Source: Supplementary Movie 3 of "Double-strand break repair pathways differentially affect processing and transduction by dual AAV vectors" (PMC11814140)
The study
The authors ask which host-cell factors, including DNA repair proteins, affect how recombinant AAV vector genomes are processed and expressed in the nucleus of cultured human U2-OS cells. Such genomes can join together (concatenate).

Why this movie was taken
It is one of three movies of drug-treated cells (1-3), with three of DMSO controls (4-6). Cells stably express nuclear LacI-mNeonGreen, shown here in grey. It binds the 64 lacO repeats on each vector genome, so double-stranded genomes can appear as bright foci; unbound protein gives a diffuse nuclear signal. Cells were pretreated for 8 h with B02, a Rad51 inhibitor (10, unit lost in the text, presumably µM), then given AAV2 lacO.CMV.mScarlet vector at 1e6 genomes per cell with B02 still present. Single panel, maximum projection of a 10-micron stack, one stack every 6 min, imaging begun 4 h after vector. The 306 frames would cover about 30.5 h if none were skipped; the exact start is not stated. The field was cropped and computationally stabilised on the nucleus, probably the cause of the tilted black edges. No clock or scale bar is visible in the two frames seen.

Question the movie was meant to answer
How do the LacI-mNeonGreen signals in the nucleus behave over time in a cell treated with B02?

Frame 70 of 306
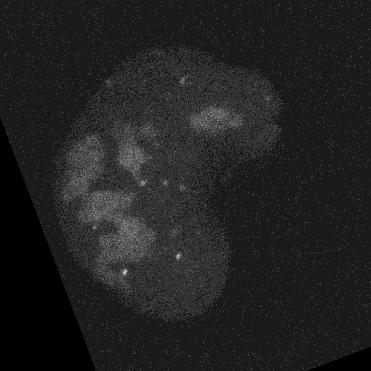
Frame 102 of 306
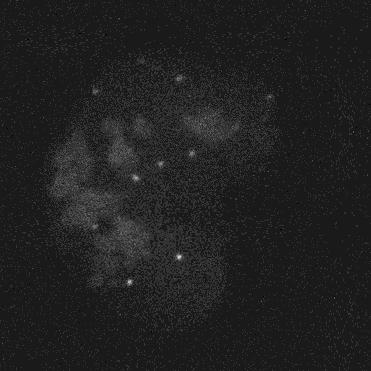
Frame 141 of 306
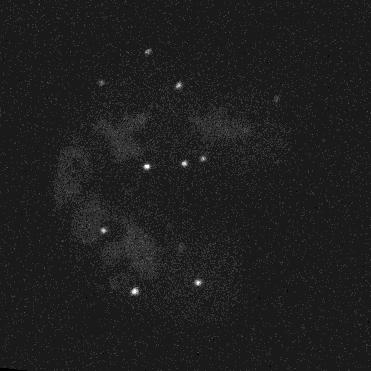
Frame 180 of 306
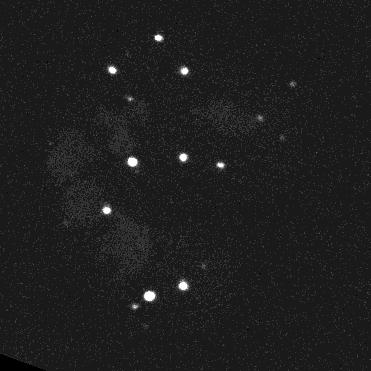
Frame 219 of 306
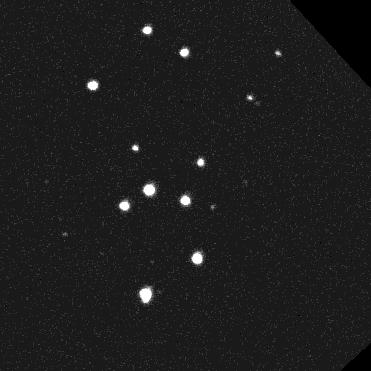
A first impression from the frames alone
Separate vector foci switch from a long plateau to strong growth in place, staggered over about 3 h. For hours the foci stay small and nearly constant in number. They then brighten severalfold, one after another, without visibly merging; the upper-left focus, for example, is dim at frame 141 and bright by 149. Free reporter is roughly level during the first part of this growth, so a general signal rise does not explain it. Recombinant AAV carries no Rep, so true amplification is not expected. Accretion or conversion of waiting single strands, host-polymerase copying, or looser chromatin that lets LacI bind more fully are all possible. A shared window with local starts suggests a nucleus-wide permissive state, perhaps S phase, plus a stochastic trigger at each site. U2-OS maintain telomeres by ALT, so recombination-linked copying is a further speculative route, and partial Rad51 inhibition would bear on it.

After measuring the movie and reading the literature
Viral-vector DNA spots brighten without visibly fusing
In one filmed cell given a gene-therapy vector, most separate spots of vector DNA (10 of 11 measured) began brightening within about two hours of the typical start time without visibly merging; five other cells also brightened, but only one of them clearly showed the same wait followed by a clustered start, and the cause was not tested.

What could not be tested comes first: no measure of DNA per focus, no cell-cycle marker and no raw stacks are available, so cause and mechanism are open.

The movie shows LacI-mNeonGreen spots on lacO-bearing AAV vector genomes. The first reader saw foci wait and then grow in place, one after another. Tracking with a clipping-aware fit confirms severalfold growth: from frame 112 to 183 the top focus rises from 1050 to 12652 and the left nucleolar one from 1451 to 16645. Ten of 11 onsets lie within two hours of frame 131, more clustered than sequential. Bright foci stay at least 15 px apart until a new small spot appears beside one at frame 182, so visible fusion does not explain this growth.

Several measurements go against the simple story. Two foci gained only about 2.5-fold, some had already doubled before frame 110, and some onset fits are loose. The featured upper-left focus had dipped together with nearby diffuse signal, so part of its jump is optical recovery. After frame 150 clipping hides plateaus.

Foci brighten in all six cells, but the full pattern is rarer. Movie 5 (DMSO) shows flat foci and clustered onsets (5 of 5 fits; 4 of 6 in direct profiles). Movies 2 and 6 are clustered (4 of 4 each) but mostly lack a plateau. Movie 1 has 3 of 7, with two foci many hours later; Movie 4 has 0 of 4. Onsets still differ more between cells than within them, but foci in a cell are not independent and start frames are unstated.

Free reporter falls before and during growth, so a rising supply is not the cause. Accessibility alone is doubtful given its mild effect in yeast. Yet Movie 5 loses its diffuse pool without matching focal gain, so brightness is not a DNA count.

By inference, the likeliest reading is that genomes too dim to see join existing foci or become double-stranded there, after some change in the nucleus. The first part is compatible with concatenation. Repeated host copying is possible, but growth curves cannot decide.

The source paper already reports foci fusing and 'increasing in size and intensity', read as concatenation. Figs 3 and 4 and the supplementary legends contain no kinetics. What remains new is modest: growth without visible fusion in one cell, with clustered onset there and in one other. Strand-specific FISH, a PCNA marker and a self-complementary vector would decide.

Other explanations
1. Joining of resolved foci as the sole cause: 0.05 for Movie 3 in this window (no merger seen). Not excluded in Movies 1, 2, 4-6, where it was not measured.
2. Repeated host copying (S phase, ALT-like): 0.12. Untested. Tenfold exceeds one S-phase doubling; linear and exponential fits are equally good. The source paper saw no obvious S-phase difference in foci number (48 h snapshot, lower dose).
3. Reporter effects (accessibility, LacI bridging, release from nucleoli or nonspecific sites): 0.28. Against: free reporter falls, and in yeast accessibility had only a mild effect. For: Movie 5 loses its diffuse pool (f130-226) without matching focal gain, so brightness is not a calibrated DNA count.
4. Focus, tilt or exposure: 0.05 for the sustained rise; it does explain the dips at f125-140. Background is constant and spot width stays near 2 px in Movie 3, widening to 2.9 px in the brightest Movie 1 foci as they grow.
5. Display saturation: makes the flat tops, not the rise.

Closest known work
Nearest: PMC11814140 (source; opened, passages read). Same cells; reports rising spot size and intensity and fusion. Left as new: in Movie 3 the growth occurs without visible fusion and with clustered onsets, and similar clustering is clear in one other cell.
PMC12373274 (opened, keyword passages): AAV2 causes host replication stress, including in U2OS; no tracking of vector foci over time in passages read.
PMC6765135 (opened, keyword passages): LacI apparent Kd about 0.6 uM in yeast; accessibility effect mild.
PMC11575299, PMC9973366 (abstracts) and PMC2765622 (abstract): helper-dependent replication, DNA damage response, strand conversion and concatemers; no per-focus timing in abstracts.
PMC10542147 (preprint) could not be opened. Older lacO/LacI AAV imaging papers known from memory were not found by the searches and remain unchecked, so novelty is provisional.

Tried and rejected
Focus or exposure as sole cause: rejected for the sustained rise. Repeated frames: none found. Visible fusion in Movie 3 window: rejected. B02-only effect: clustering also in DMSO Movies 5 and 6; this does not show independence from Rad51. Linear versus exponential: uninformative. Strict transfer of free LacI into foci: not testable in max projections, and Movie 5 argues against it. A check returned nothing and was repeated as a check. Early spot counts and summed foci before pool loss (Movies 1, 4, 5) are contaminated by noise and nucleoli and not used. Movie 4 gave no clustering; Movies 2 and 6 mostly lacked a plateau; Movie 1 had two very late foci.

